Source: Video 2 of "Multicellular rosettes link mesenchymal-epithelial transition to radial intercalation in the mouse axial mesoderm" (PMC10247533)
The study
The authors use fixed and live imaging of intact mouse embryos at about embryonic days 7 to 8 to study how axial mesoderm cells build the node and notochordal plate, and test the role of the polarity protein Par3 using conditional mutants.

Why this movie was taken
It shows a control embryo (a littermate with a functionally wild-type or heterozygous Par3 genotype), for comparison with Par3 mutants. ZO-1-GFP (white) marks tight junctions and so outlines the apical borders of epithelial cells. The intact embryo was cultured with its distal tip on the coverglass, with imaging started at about E7.25. The view is ventral, anterior up, as a maximum-intensity projection of a confocal stack, so signal from different depths is overlaid. Right: unannotated movie. Left: the same movie with surface endoderm cells shaded in blues; the caption does not explain areas without blue shading. One frame every 12 min, clock 0.0 to 8.0 h; scale bar 50 µm.

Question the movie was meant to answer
How, if at all, do the ZO-1-GFP pattern and the arrangement of cells at the distal surface of a control embryo change over these hours?

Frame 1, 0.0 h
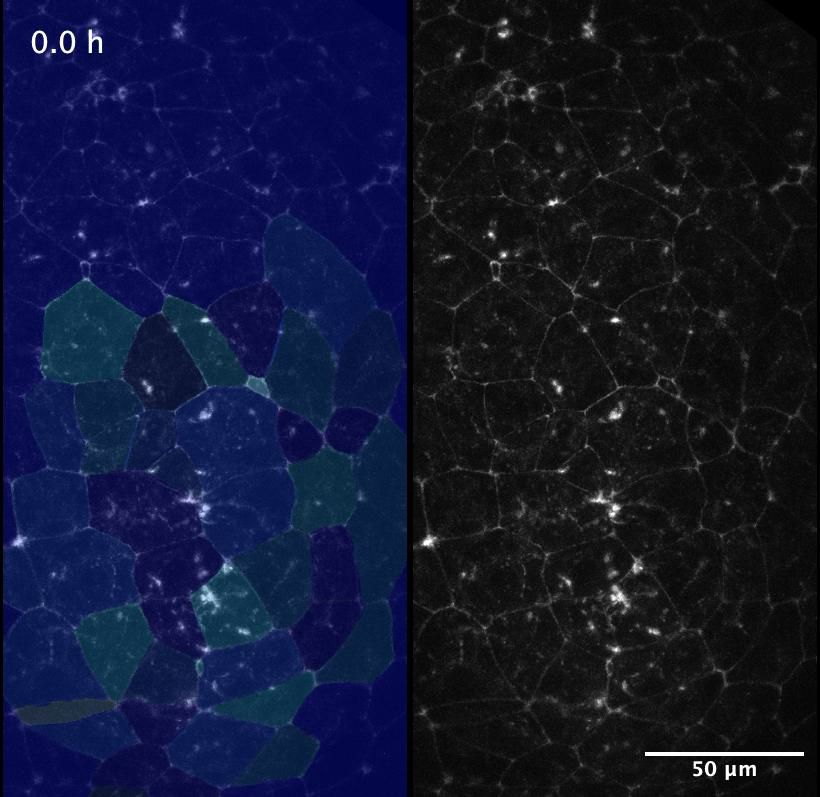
At about E7.25 the distal surface of this control embryo is still roofed by endoderm, a thin, flat epithelium whose cells are sealed together by tight junctions. ZO-1-GFP, a scaffold protein at those junctions, traces large polygonal apices, many 20–30 µm across, and the shaded endoderm cells tile the field with no obvious gap.

From other work, axial mesoderm cells that come out of the primitive streak lie beneath this layer, acquire apical–basal polarity and then insert into the surface, where their small apices form the node and notochordal plate. Par3 helps organise apical domains and junctions, so this embryo provides the normal course against which mutants can be judged.

The deeper cells may already be polarising. Bright ZO-1 clusters, some with short radiating strands, gather near the midline in the posterior half, and several fall inside endoderm outlines rather than on their borders. Because the projection overlays depths, these are probably junctional material of mesoderm cells under the roof, though vesicles or junction remnants in the endoderm itself could look similar. A few tiny apices wedged where endoderm cells meet could be cells entering or leaving the surface; one frame cannot say which. The test is whether the clusters grow into closed rings and the endoderm parts above them.

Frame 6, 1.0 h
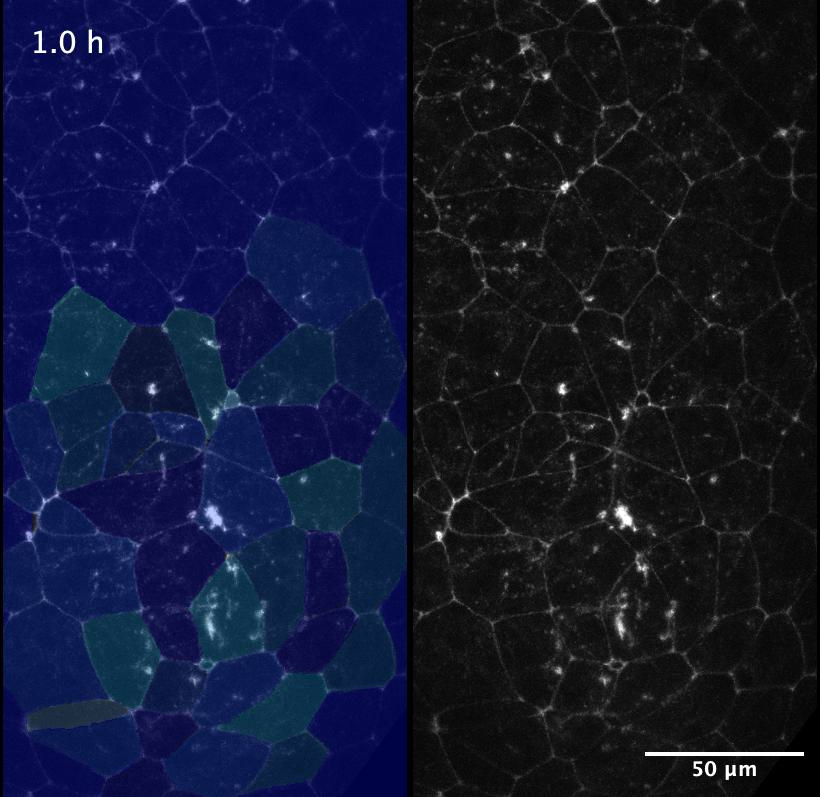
The cells under the roof appear to be gathering their junctional material into fewer, denser sites, as expected if they are building apical domains before reaching the surface. Over the hour the branched ZO-1 cluster near the midline draws in its strands and compacts. The more posterior one resolves by about 0.2–0.4 h into a streak along the anterior–posterior axis, and a second streak stands beside it by 1.0 h. Such persistence favours organised junctions over transient vesicles, though no ring has closed and depth remains unresolved.

The endoderm still covers them and is probably dividing. Toward one lateral edge, a single large cell constricts abruptly between 0.4 and 0.6 h into two small outlines flanking a bright junction, with neighbours' borders drawn in, as in epithelial cytokinesis. By 1.0 h the cell just anterior to the compact cluster has done the same, so several borders converge on its pinch. Both pairs keep the parent's shading, but without a DNA marker division is inferred. The tiny wedged apex nearby rounds up and loses about a third of its area, so it may be leaving the surface or merely squeezed by these neighbours. Thin unshaded slivers along some borders are probably seams in the shading.

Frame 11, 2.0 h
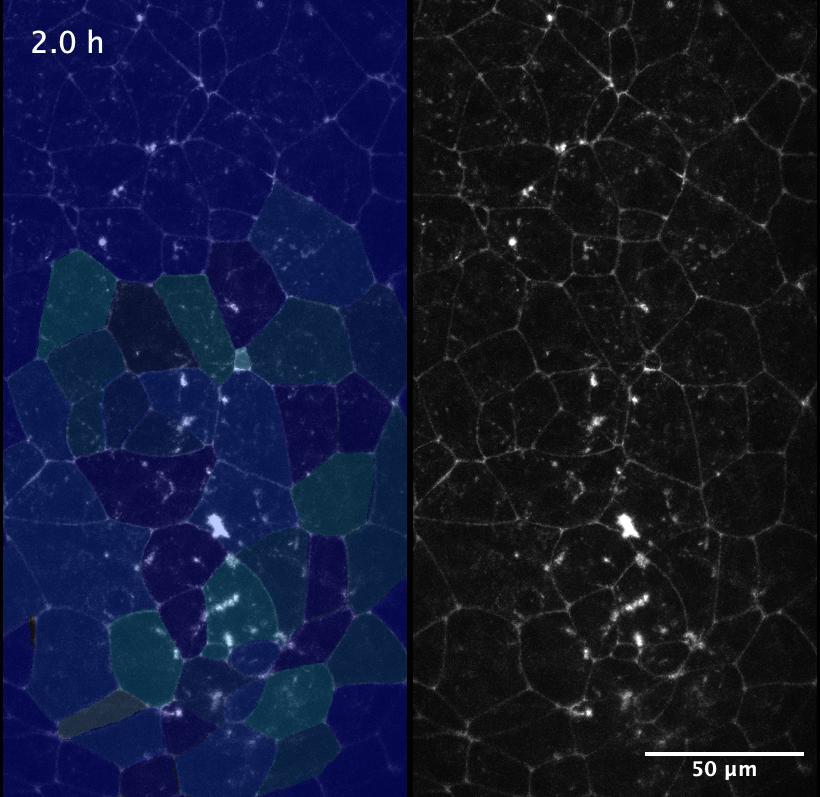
The ZO-1-rich cells under the roof are probably remodelling contacts with one another, and some now clearly move independently of the endoderm. One bright focus anterior to the compact cluster slides from the middle of one endoderm outline, across its border and into the next, which suggests that it lies in a deeper layer. Farther posterior, the axial streak shortens to a spot while a transverse row of puncta appears by about 1.4–1.6 h and then tilts. Such a row could be a seam between polarising mesoderm cells. The compact cluster persists, and no ring has closed.

The endoderm stays continuous as recently divided cells spread out again. The crowded vertex loosens while the smaller daughter anterior to the cluster enlarges, and the lateral pair grows as its bright shared junction dims to an ordinary border. A third cell, behind the posterior clusters, constricts at about 1.4 h and is two small ovals by 1.6 h, probably another division. One oval lies beside the tiny posterior apex, which was already there at 0.0 h and has enlarged. The more anterior wedged apex has reopened to about its starting size, weakening the idea that it was leaving.

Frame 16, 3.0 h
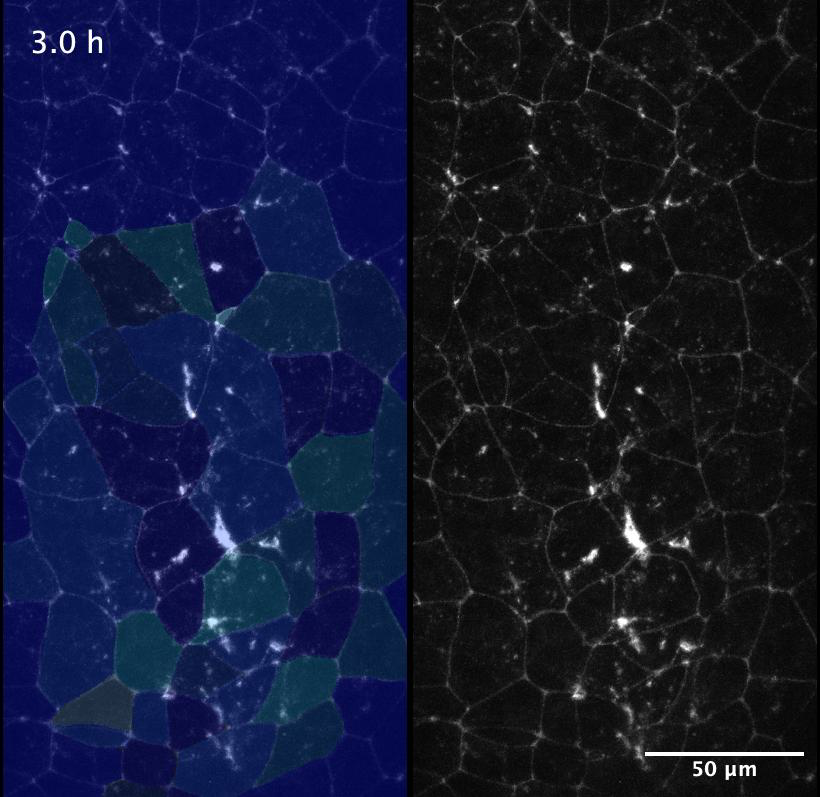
The cells under the roof now appear to be joining their junctional patches into lines along the midline, as expected if neighbouring mesoderm cells are linking small apical surfaces. Two ZO-1 foci stretch toward each other and meet end to end by 3.0 h, forming a streak about 17 µm long, while the compact cluster behind them lengthens from about 9 to 16 µm, partly by taking in a small focus at its posterior end. These streaks nearly hold position as the endoderm borders over them shift anteriorly, strengthening the case for a separate, deeper layer. No ring has closed, and the posterior transverse row collapses into a spot by about 2.6 h, so it was not a lasting seam.

The roof stays closed. The wedged apex shrinks to about half its area at 2.0 h but keeps an outline, so exit is possible but has not happened. The small posterior ovals have grown into ordinary endoderm cells, as expected of daughters spreading after division. Farther anterior and lateral, one endoderm cell narrows, then appears as two small outlines at 3.0 h, probably dividing too.

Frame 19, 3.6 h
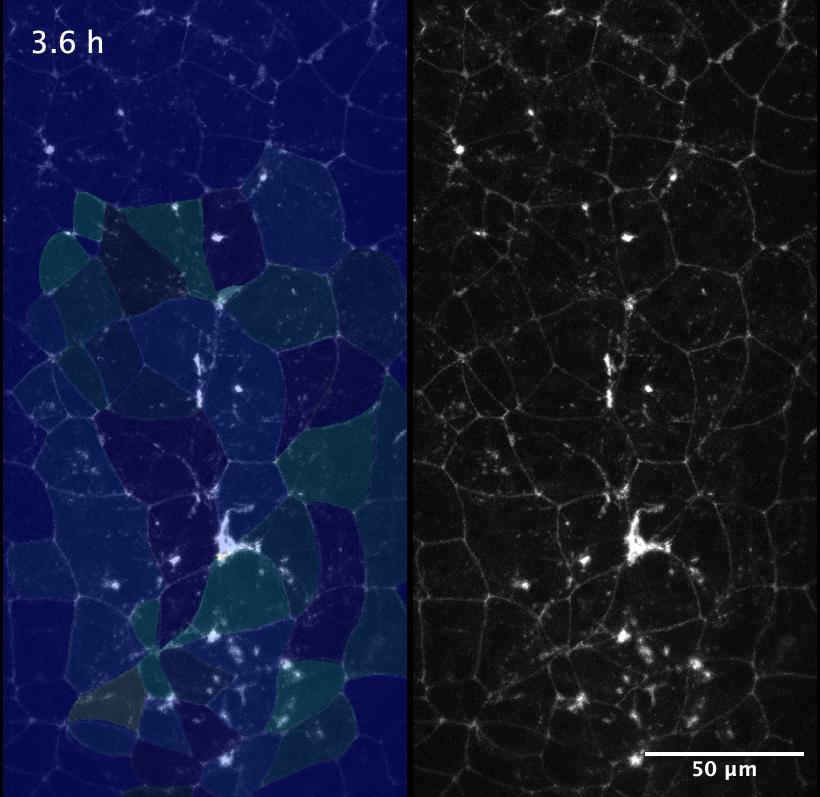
The cells under the roof are probably joining their contacts into a branched network, as expected where several polarising mesoderm cells meet. A side patch of ZO-1 joins the compact midline cluster by about 3.4 h, and a curved anterior arm is clear by 3.6 h. No apex is enclosed yet. The streak farther anterior instead thins and splits into two segments, so that link was less stable than it looked.

The endoderm appears to be dividing while keeping its seal. Posteriorly, a rounded cell narrows abruptly between 3.2 and 3.4 h. By 3.6 h it is two small outlines touching at a pinch, with neighbours' borders drawn in toward it, as in epithelial cytokinesis, although without a DNA marker squeezing by neighbours is also possible. The two lateral outlines seen at 3.0 h have since enlarged and rounded, strengthening the division reading there. Division may help the roof keep its area while it shifts anteriorly, and no opening over the midline has appeared.

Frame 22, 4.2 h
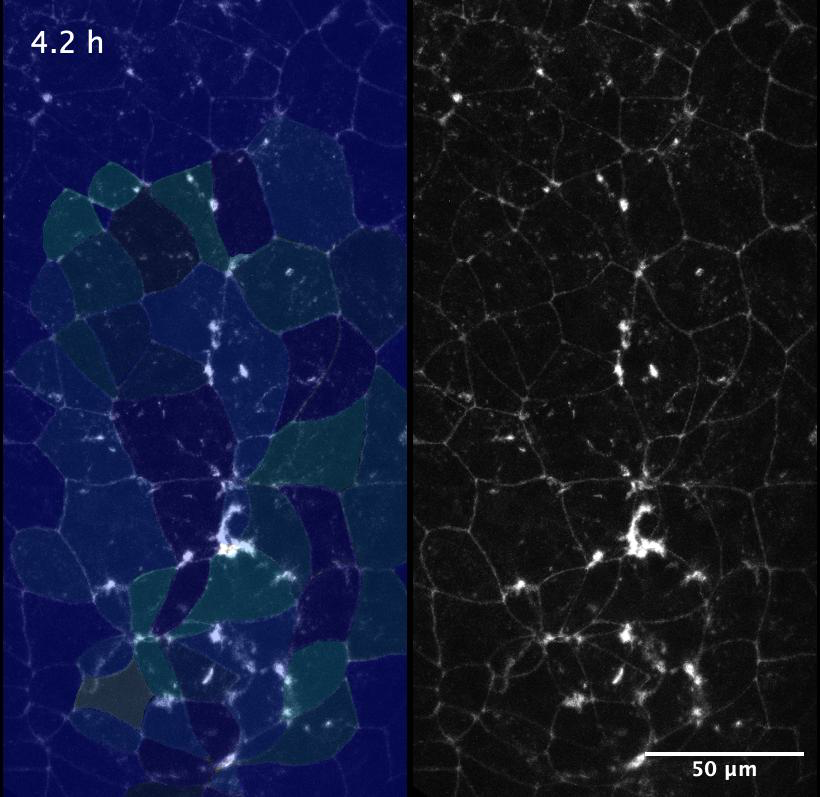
The cells under the roof now seem close to enclosing an apical domain. The anterior arm of the midline ZO-1 cluster curls between 3.8 and 4.2 h into a thick hook around a dark space about 6 µm wide. That is the size expected of a small mesoderm apex, but the ring is still open on one side. Farther posterior, separate foci persist and some lengthen, so other cells may be at earlier stages.

The endoderm cell over the cluster's anterior side is probably dividing. It is a broad polygon at 3.8 h, an hourglass at 4.0 h, and by 4.2 h two same-shaded outlines meeting at a pinch just ahead of the hook, the narrower one lying over the hook itself. A lateral cell beside the earlier posterior pair splits in the same way over the same 0.4 h, and that pair enlarges on either side of its pinch, supporting division there. The roof is thus being re-tiled directly above and beside the clusters, but no lasting gap has opened.

The anterior streak fragments further and shifts anteriorly with the endoderm, while the cluster stays put, so my earlier use of that streak as evidence for a separate layer is weakened.

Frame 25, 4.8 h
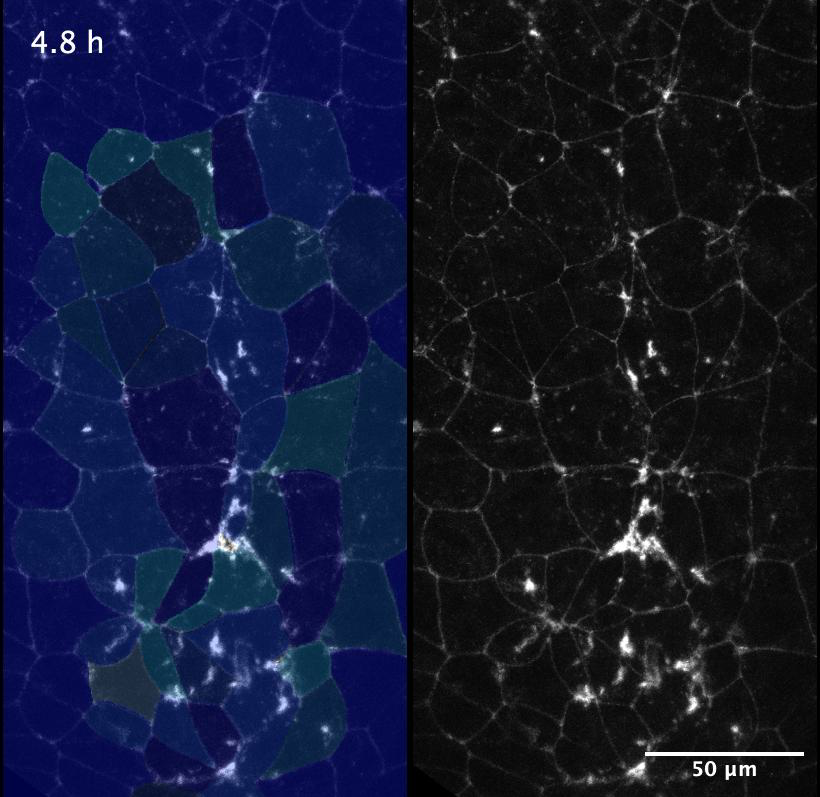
The midline mesoderm group is probably beginning to break through the roof. A small unshaded patch appears over its densest ZO-1 at 4.4 h and stays at about 10 µm² through 4.8 h, where three or four endoderm cells meet. The caption does not define unshaded areas, so calling this emerging mesoderm is an inference. In another control movie of this study, dense covered clusters are labelled unemerged axial mesoderm and exposed honeycombs emerged, which supports it.

The cluster also seems to tie its junctions into those of the endoderm. A separate ZO-1 focus on a neighbouring endoderm border joins its posterior side by about 4.4–4.6 h, the base spreads from about 11 to 21 µm, and its two ends taper into endoderm borders, although overlaid depths could make deeper junctions seem joined to the roof. The enclosed dark space narrows slightly, so the hook has not grown into an open apex as I anticipated.

The anterior daughter of the cell split at 4.0–4.2 h spreads again, leaving only its narrow sister over the hook. Farther posterior, the foci remain discrete and some turn irregular or branched, without forming rings, so those cells appear to lag behind.

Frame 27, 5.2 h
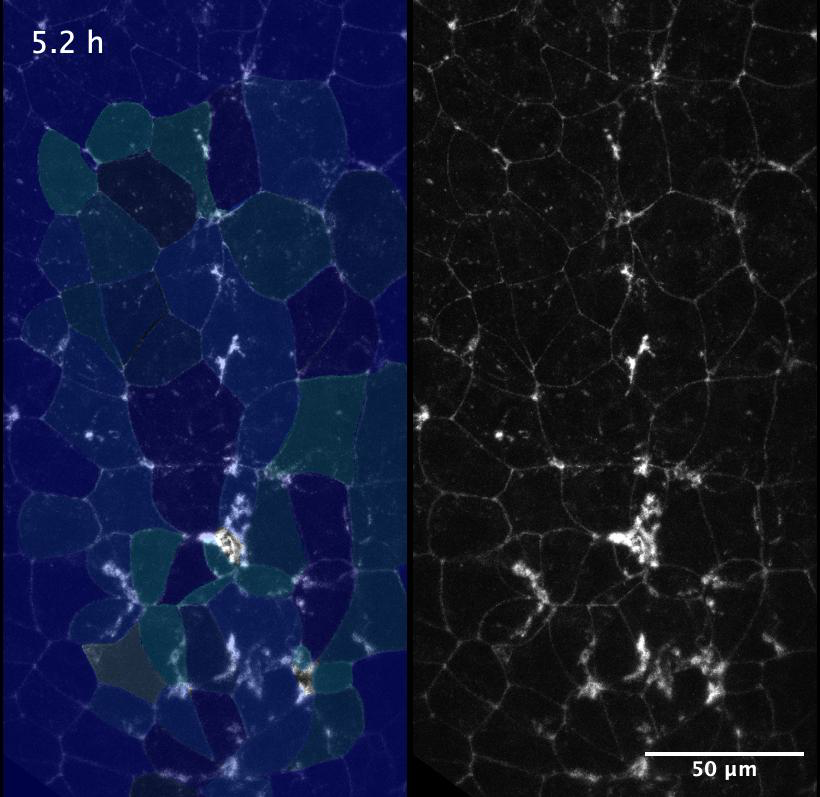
Mesoderm cells are probably breaking through the roof at two sites, each opening between two halves of an endoderm cell that has just divided. At the midline the exposed patch grows from about 10 to 40 µm² as the endoderm cell just posterior constricts at 5.0 h and becomes two small outlines by 5.2 h, one on each side of the ZO-1. Beside the posterior clusters, another endoderm cell splits between 4.8 and 5.0 h, and an unshaded slit appears in the cleft between its two parts and widens. Division may loosen the roof where mesoderm is pressing up, or the emerging cells may divert cleavage to that place; timing alone cannot say, and the midline patch predates the split.

The midline cluster loses its posterior taper by 5.0 h and becomes a thick mesh with tiny dark spaces as the hook's opening fills. This suggests several very small, crowded apices instead of one expanding ring.

Other cells continue assembling junctions. In the anterior midline, the trailing piece of the old streak and a neighbouring focus extend until they nearly touch by 5.2 h, and a lateral focus elongates to an endoderm vertex.

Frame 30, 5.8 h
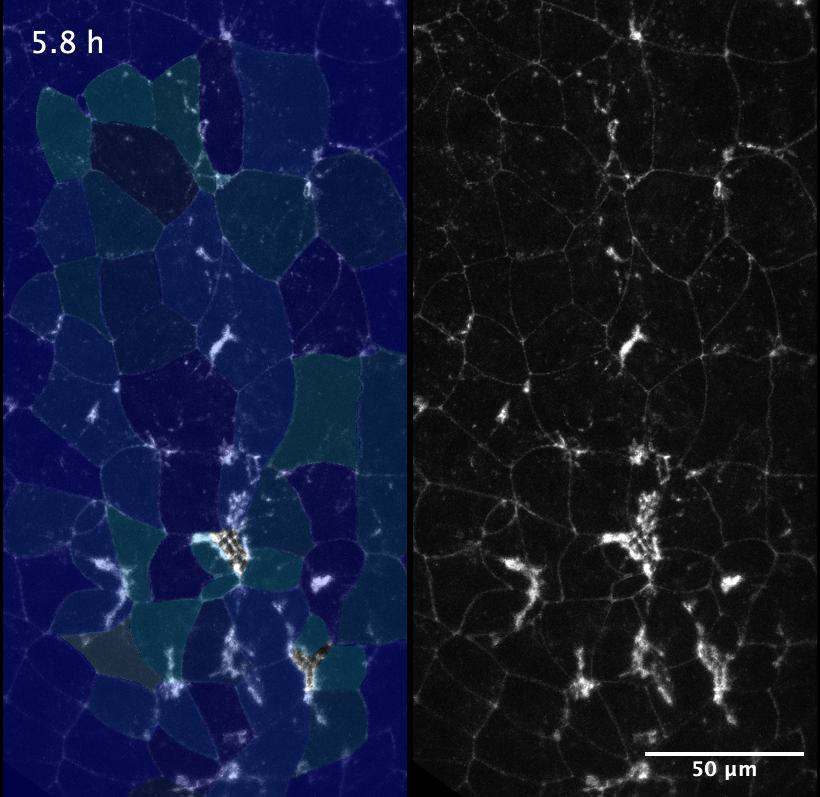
Mesoderm cells at the midline now seem to be sorting their ZO-1 into individual borders, turning shared junctional clumps into a group of very small apices. Since 5.2 h the dense mesh has resolved into a honeycomb of dark spaces only 2–3 µm across, which supports several crowded apices rather than one ring. The unshaded patch over it grows by about half, to roughly 60 µm², while its anterior arm remains under shaded endoderm, so emergence is probably partial.

At the posterior site the unshaded patch spreads from a slit into a Y, its fork running between the two re-expanding daughters of the divided endoderm cell, suggesting that mesoderm emerges by parting roof junctions, including that newly formed one. The ZO-1 there stretches into an anterior–posterior streak nearly 30 µm long. At the midline, too, the daughters grow along the flanks of the opening while it enlarges, so the roof yields locally without losing cells there.

Just anterior to the honeycomb, an irregular ZO-1 clump becomes a narrow, nearly closed outline, possibly a nascent apex still under the roof. The lateral focus extends by 5.4 h, then compacts and leaves the endoderm border, so that link was transient. The anterior endoderm shifts roughly 10 µm farther anteriorly while the midline cluster stays put.

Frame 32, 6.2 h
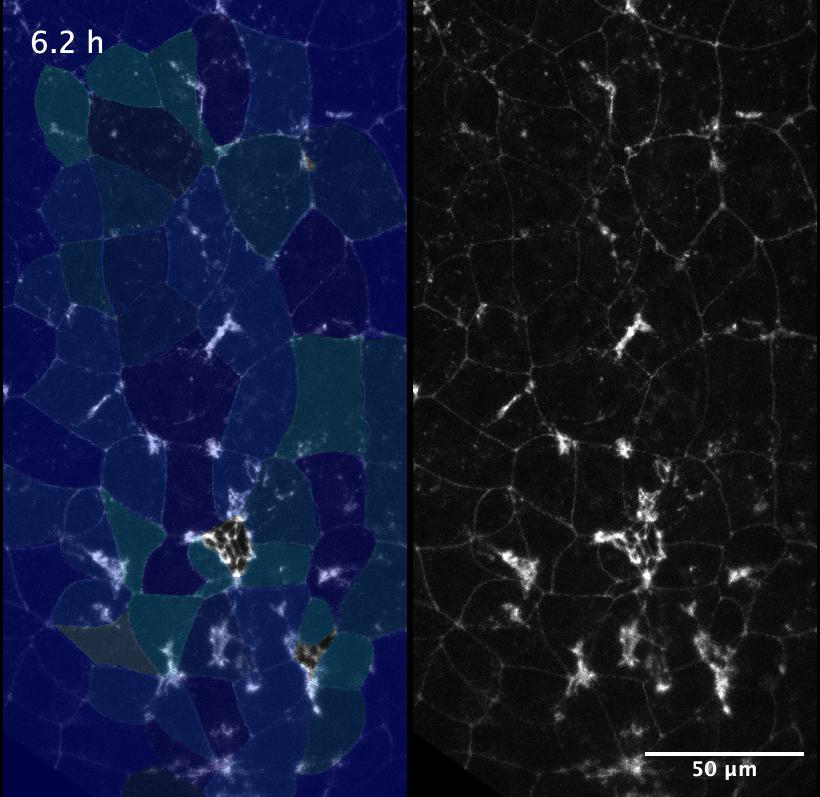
Mesoderm cells at the midline are opening their apical surfaces, so emergence is moving from parting the roof to claiming area within it. Between 5.8 and 6.2 h the spaces in the honeycomb widen and lengthen, the largest to about 3 by 8 µm, while the ZO-1 borders between them thin. The unshaded patch more than doubles, from about 60 to 140 µm², growing steadily to about 14 by 18 µm. ZO-1 is probably being spread along lengthening junctions as the apices expand. Its posterior tip stays fixed where the daughters of the divided endoderm cell meet, and the anterior arm, still under shaded endoderm, begins to show tiny spaces of its own.

At the posterior site the Y fills in at its fork while its posterior stem is covered again, so its exposed area does not change overall. The curved lateral cluster splits by 6.0 h, leaving a compact mesh and a separate spot.

The lateral focus stretches back to its endoderm vertex by 6.0 h, so the link I called transient is better read as repeatedly remade. A new unshaded speck, at an anterior endoderm border that already carried a bright ZO-1 focus, may be another opening, but one frame cannot establish that.

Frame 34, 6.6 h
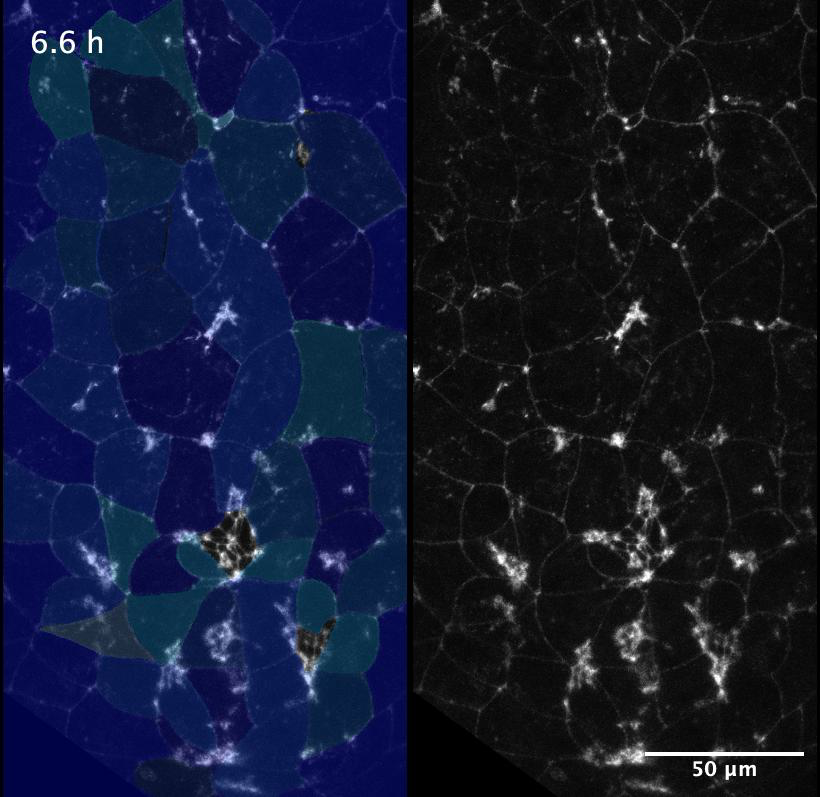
Mesoderm cells at the midline are still expanding and separating their apices within the roof. The unshaded patch changes from a triangle to a diamond, widening from about 14 to 17 µm and gaining some 40% in area, while thick ZO-1 borders thin into a fine polygonal mesh. Its posterior tip stays anchored at the endoderm vertex, so the opening grows mainly anteriorly and sideways. The posterior-lateral opening also broadens into a wedge containing small meshes.

Another group appears to be following the same course beneath intact endoderm. Behind the midline opening, an elongated ZO-1 clump rounds up by 6.6 h into a mesh about 10 µm across with dark spaces. This supports apices beginning to separate before emergence.

The anterior speck persists and becomes an oval about 7 µm long, probably a third opening, though it lacks a clear honeycomb. The narrow outline I called a possible nascent apex collapses into a clump, so that reading is weakened. The lateral focus detaches from its vertex again, consistent with unstable contact.

